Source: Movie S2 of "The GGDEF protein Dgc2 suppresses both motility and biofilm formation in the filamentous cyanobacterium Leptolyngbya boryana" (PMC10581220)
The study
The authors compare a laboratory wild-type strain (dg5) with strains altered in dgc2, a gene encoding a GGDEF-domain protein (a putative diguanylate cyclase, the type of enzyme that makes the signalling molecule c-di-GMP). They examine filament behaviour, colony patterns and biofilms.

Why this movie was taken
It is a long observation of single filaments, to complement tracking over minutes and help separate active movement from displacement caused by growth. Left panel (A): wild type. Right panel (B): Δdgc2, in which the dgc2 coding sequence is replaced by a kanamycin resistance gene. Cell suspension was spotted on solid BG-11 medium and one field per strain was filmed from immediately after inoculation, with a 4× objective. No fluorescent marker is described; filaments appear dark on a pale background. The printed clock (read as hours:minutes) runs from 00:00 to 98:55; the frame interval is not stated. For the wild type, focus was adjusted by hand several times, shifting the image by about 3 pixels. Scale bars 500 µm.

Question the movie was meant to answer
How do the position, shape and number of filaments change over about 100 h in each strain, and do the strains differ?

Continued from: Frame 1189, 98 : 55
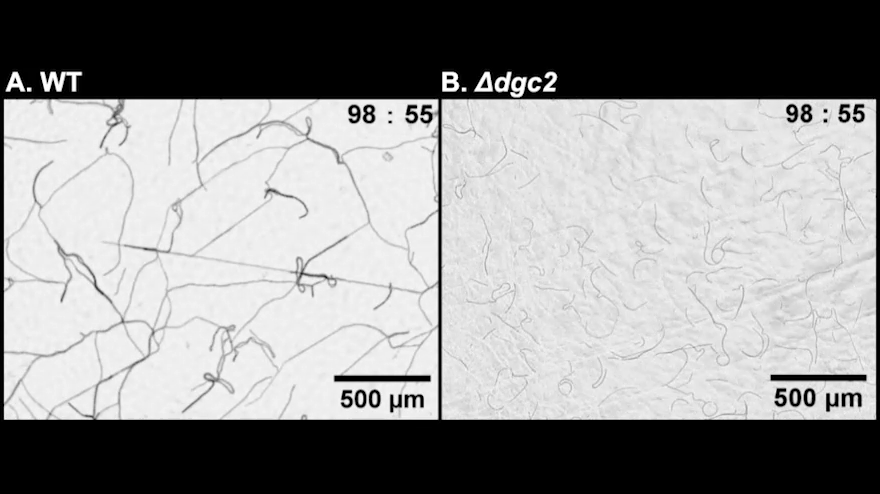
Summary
*Leptolyngbya* filaments are chains of dividing cells, so growth lengthens them while gliding moves them whole. Wild-type filaments stayed anchored throughout. After little growth by 12:25, the central one lengthened from about 280 µm (24:55) to 1,900 µm (76:15), doubling roughly every 17 h. Ends advanced past fixed bends, kinks and folds formed where growth probably buckled against attachment, and from about 50 h growing ends met neighbours, building a fixed web in which some ends finally ran side by side.

Δdgc2 filaments moved in phases. A few relocated from the first hour; movement spread after about 12 h and peaked near 27 h, when less than half of the filament length stayed in place over ten minutes. They then settled: from about 44 to 60 h some 96% stayed put while the filaments grew, one doubling in about 16 h, much as in wild type. From about 61 h they mobilised again, folding, coiling and tangling, probably when one end stuck while the rest pushed; in other gliding cyanobacteria, filaments longer than about 150 µm buckle on meeting an obstacle (PMC11178357). Some resting filaments broke, and pieces glided off (47:05, 51:25). Contacts came apart, and no lasting bundle formed by 98:55. Dgc2 therefore probably restrains gliding, plausibly through c-di-GMP, which was not measured.

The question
The movie answers clearly for position and shape, partly for number. Wild-type filaments kept their places for about 99 h and changed shape by elongating and buckling (00:00, 37:25, 70:25, 98:55). Δdgc2 filaments relocated and refolded within ten minutes. The best cases are a lengthwise slide of over 200 µm in ten minutes after a short reversal (12:05–12:25) and repeated shuttling along one line (26:55–31:00), which growth and drift cannot explain. Visible Δdgc2 filaments rose from roughly ten to about 45 during the resting phase and to nearly a hundred by 84 h, mostly short; rough agar makes the late counts uncertain. Breakage contributes, but its share against arrivals and growth of tiny fragments is unknown. Wild-type number is obscured by overlaps and ends growing in. One field per strain cannot prove that losing dgc2 is the cause, but in the study's 20-minute movie of four strains the strain labelled Δdgc2;dgc2ex stays as still as wild type, while Δdgc2 and the separate dgc2− strain move.

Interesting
1. Δdgc2 motility comes in two waves separated by about 15–20 h of rest, although growth continues. Filaments may switch between attached and gliding states, or drying, light, nutrients or density may gate them. The phases are sure in this field, their cause unknown. Test: repeat fields with controlled humidity and light, and a c-di-GMP reporter.

2. The Δdgc2 agar gains tracks, dents and a rough texture by 88:25, while the wild-type background stays smooth. In the study's ink movie a gliding Δdgc2 filament leaves an ink-stained trail of secreted material, so some tracks here are probably slime; others may be furrows. Drying and focus could explain part of the general texture. Test: polysaccharide staining, surface profiling, and track-following by fresh filaments.

3. Δdgc2 filaments stay mostly shorter than wild type although one followed through the resting phase grew about as fast. Breakage is seen in resting filaments, and released pieces glide away, spreading the population; whether motility causes the breaks is a guess, and this strain also started shorter. Test: length-matched inocula, continuous tracking of breaks and division rate, and a non-gliding Δdgc2 pilus mutant.

